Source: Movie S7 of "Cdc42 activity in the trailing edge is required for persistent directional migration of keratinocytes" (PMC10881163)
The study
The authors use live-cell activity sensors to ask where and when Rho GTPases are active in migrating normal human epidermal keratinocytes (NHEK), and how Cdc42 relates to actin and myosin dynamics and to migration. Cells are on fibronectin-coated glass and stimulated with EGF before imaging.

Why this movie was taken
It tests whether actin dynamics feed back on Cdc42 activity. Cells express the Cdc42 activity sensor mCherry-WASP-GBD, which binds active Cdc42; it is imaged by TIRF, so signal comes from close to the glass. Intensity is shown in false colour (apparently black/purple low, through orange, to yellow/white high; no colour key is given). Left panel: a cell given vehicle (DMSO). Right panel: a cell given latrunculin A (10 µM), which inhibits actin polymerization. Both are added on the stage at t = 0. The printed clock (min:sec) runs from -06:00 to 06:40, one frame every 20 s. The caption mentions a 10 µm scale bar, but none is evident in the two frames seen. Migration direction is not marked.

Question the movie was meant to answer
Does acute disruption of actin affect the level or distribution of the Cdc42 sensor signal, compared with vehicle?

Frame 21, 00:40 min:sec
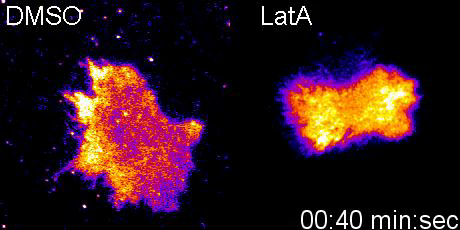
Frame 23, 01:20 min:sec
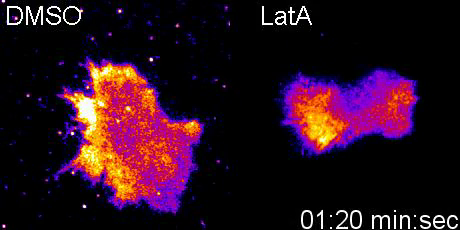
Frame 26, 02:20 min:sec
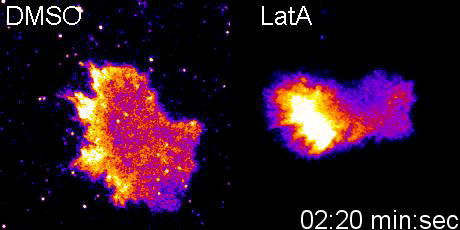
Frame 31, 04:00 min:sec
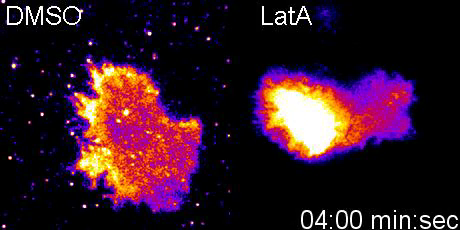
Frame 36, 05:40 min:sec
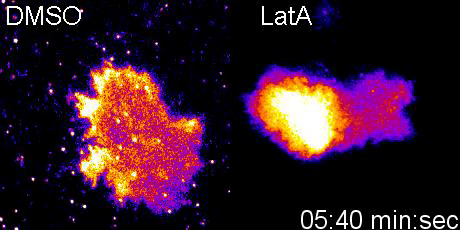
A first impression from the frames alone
After latrunculin, one giant Cdc42 sensor domain grows from the patch that was already strongest, not from new sites or the whole membrane. Seen: the rear patch is present from the first frame, is the only strong signal left at 01:20, brightens from 01:40 and fills much of that end by 02:20. The narrower end had its own strong patch at 00:40, but that patch is lost and does not re-form. Known: Cdc42 can amplify itself through GEF-containing positive feedback, and actin can supply negative feedback. Inference: actin may limit the size of a zone whose position is stored without fast-turnover actin (residual GEF, lipid, septin or adhesion). Removing actin would then turn a graded rear band into one dominant domain. A general loss of a GAP brake would predict a rise at both ends, which is not seen. Closer glass contact at this end remains an alternative.

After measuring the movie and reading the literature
After latrunculin the cell rear brightens nearly at once
In the one latrunculin-treated keratinocyte shown, the Cdc42 sensor brightens over most of the rear within about 40 seconds, as the rear stops retracting and spreads over the glass, and not as a slow spread from its brightest patch; the paper already reports the brighter, broader rear signal.

What cannot be tested comes first: there is one latrunculin cell, no membrane or volume marker, and a clipped display. The cause of the brightening is therefore open.

A migrating keratinocyte keeps active Cdc42 at its retracting rear. The first reader saw latrunculin turn this band into one giant domain, and proposed that it grew from the strongest patch, whose position is remembered without actin.

Much of the picture is real (1 of 1 cell). The patch holds one place before drug and is the only strong signal left at 01:20; the bright region then expands from 684 to 3742 px in two minutes as essentially one object, while the narrow end dims. The vehicle cell (1 of 1) does not brighten, and untreated cells in four other movies keep rear bands.

'Grows from the patch' does not hold as written. Inside the rear footprint, brightening starts within one to two frames at all distances. The same test on synthetic zones detects spread at up to 24 px per frame clearly (correlation 0.88-1.00, against 0.24 observed), and the patch is not the best-fitting origin: that lies about 30 px away. The relative rise is lowest at the patch. Against this, onset drifts slightly outward from the patch, compatible with a spread near 40 px per frame, and the absolute rise correlates 0.54 with the pre-drug map. A very fast zone is not excluded, and patch pixels are close to the ceiling.

A second event accompanies the change. The rear edge retracts until 01:20, reverses in the very frame when brightening begins, and spreads by about 36 px; the rear footprint doubles. TIRF reports near-glass sensor, so contact and activity are mixed. An equal increment fits as well as a common gain, so the pixels do not choose between them. The paper used an EGFP control in Fig. 1A but describes none for the latrunculin assay.

The front 'patch' at 00:40 belongs to a one-frame flash followed by a whole-cell step down, and is weak evidence of a competing domain. The absent front rise cannot rule out a general loss of a brake, because front lifting could hide it.

The paper already reports that latrunculin broadens and raises the rear signal, shows this cell in Fig. 2E, averages more than 27 cells in Fig. 2F, and proposes actin-based negative feedback. Similar damping is known in neutrophil-like cells, and actin-independent retention of a Cdc42 site in yeast mutants. What remains is an untested idea that actin sets amplitude, not place. Score low.

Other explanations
Probabilities concern the rear rise in this one cell; 1 and 2 can overlap with the best explanation.
1) Self-amplifying zone from the stored patch (first reader). For: site kept, one domain, absolute rise correlates 0.54 with the pre-drug map, weak outward drift of onset. Against: spread at 24 px/frame or slower excluded, patch is not the best origin (rank 118 of 210), lowest relative rise at the patch. A faster spread remains. 0.15.
2) Mainly TIRF contact or thickness change (rear settles, front lifts). For: footprint doubles, edge reverses in the same frame, earliest-onset fit lies toward the rear margin, an equal increment fits as well as a gain, no volume marker. Against: gain persists inside the old footprint; mean rise over n>27 cells, which could share the artefact. 0.35.
3) Focus or laser step. Fits the frame 21>22 drop; cannot give rear up and front down afterward. 0.05.
4) Limited-pool redistribution from front to rear. Direction fits; but the front falls mostly before the rear gains, and the total rises from 1146k (frame 19) to a clipped 1500k. 0.1.
5) Drift, bleaching, repeated frames: no zero inter-frame difference, DMSO cell stable in mean. Excluded as the cause.

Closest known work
Nearest: PMC10881163 (source, opened): same cell, same rear broadening and rise, same actin-negative-feedback idea. Left as new: only the check that the rise is not a slow spread from the patch, and its timing with rear-edge reversal, in one cell.
PMC8595684 (opened): neutrophil-like cells; latrunculin A raises the amplitude of Cdc42 responses, read as a rapid actin-dependent negative signal. Same sign; differs in cell, optogenetic stimulus, and no stored rear zone.
PMC5106388 (opened): fission yeast; latrunculin A disperses the CRIB reporter from tips, but in sty1 or wis1 mutants it stays without actin. Same: a Cdc42 site kept without actin; differs: yeast tip, and opposite outcome in wild type.
PMC4383620 (not opened, abstract opening only): yeast Cdc42 polarises independently of GDI extraction and actin-based trafficking.

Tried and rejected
'A common gain scales up the whole rear' was my first wording and is withdrawn: a pure gain and a pure increment fit equally, and gain plus clipping predicts frame 29 poorly (R2 -0.08, -0.14, 0.16 from frames 19, 23, 24). 'All at once' is narrowed to 'within about 1-2 frames', since onset has some order, best centred about 30 px from the patch. Thresholded area growth was rejected as evidence for a spreading zone, because uniform brightening under a ceiling also gives it. Correlation of the pre-drug map with the rear pattern (0.96 at frame 24) was rejected as evidence for seeding: it was 0.95 at frame 23 and decays to 0.54 by frame 39; in the DMSO cell, whole-cell, 0.85 to 0.54. S5 was only inspected by eye. Literature searches cover open papers only and found no other mammalian latrunculin-enlarged Cdc42 zone.

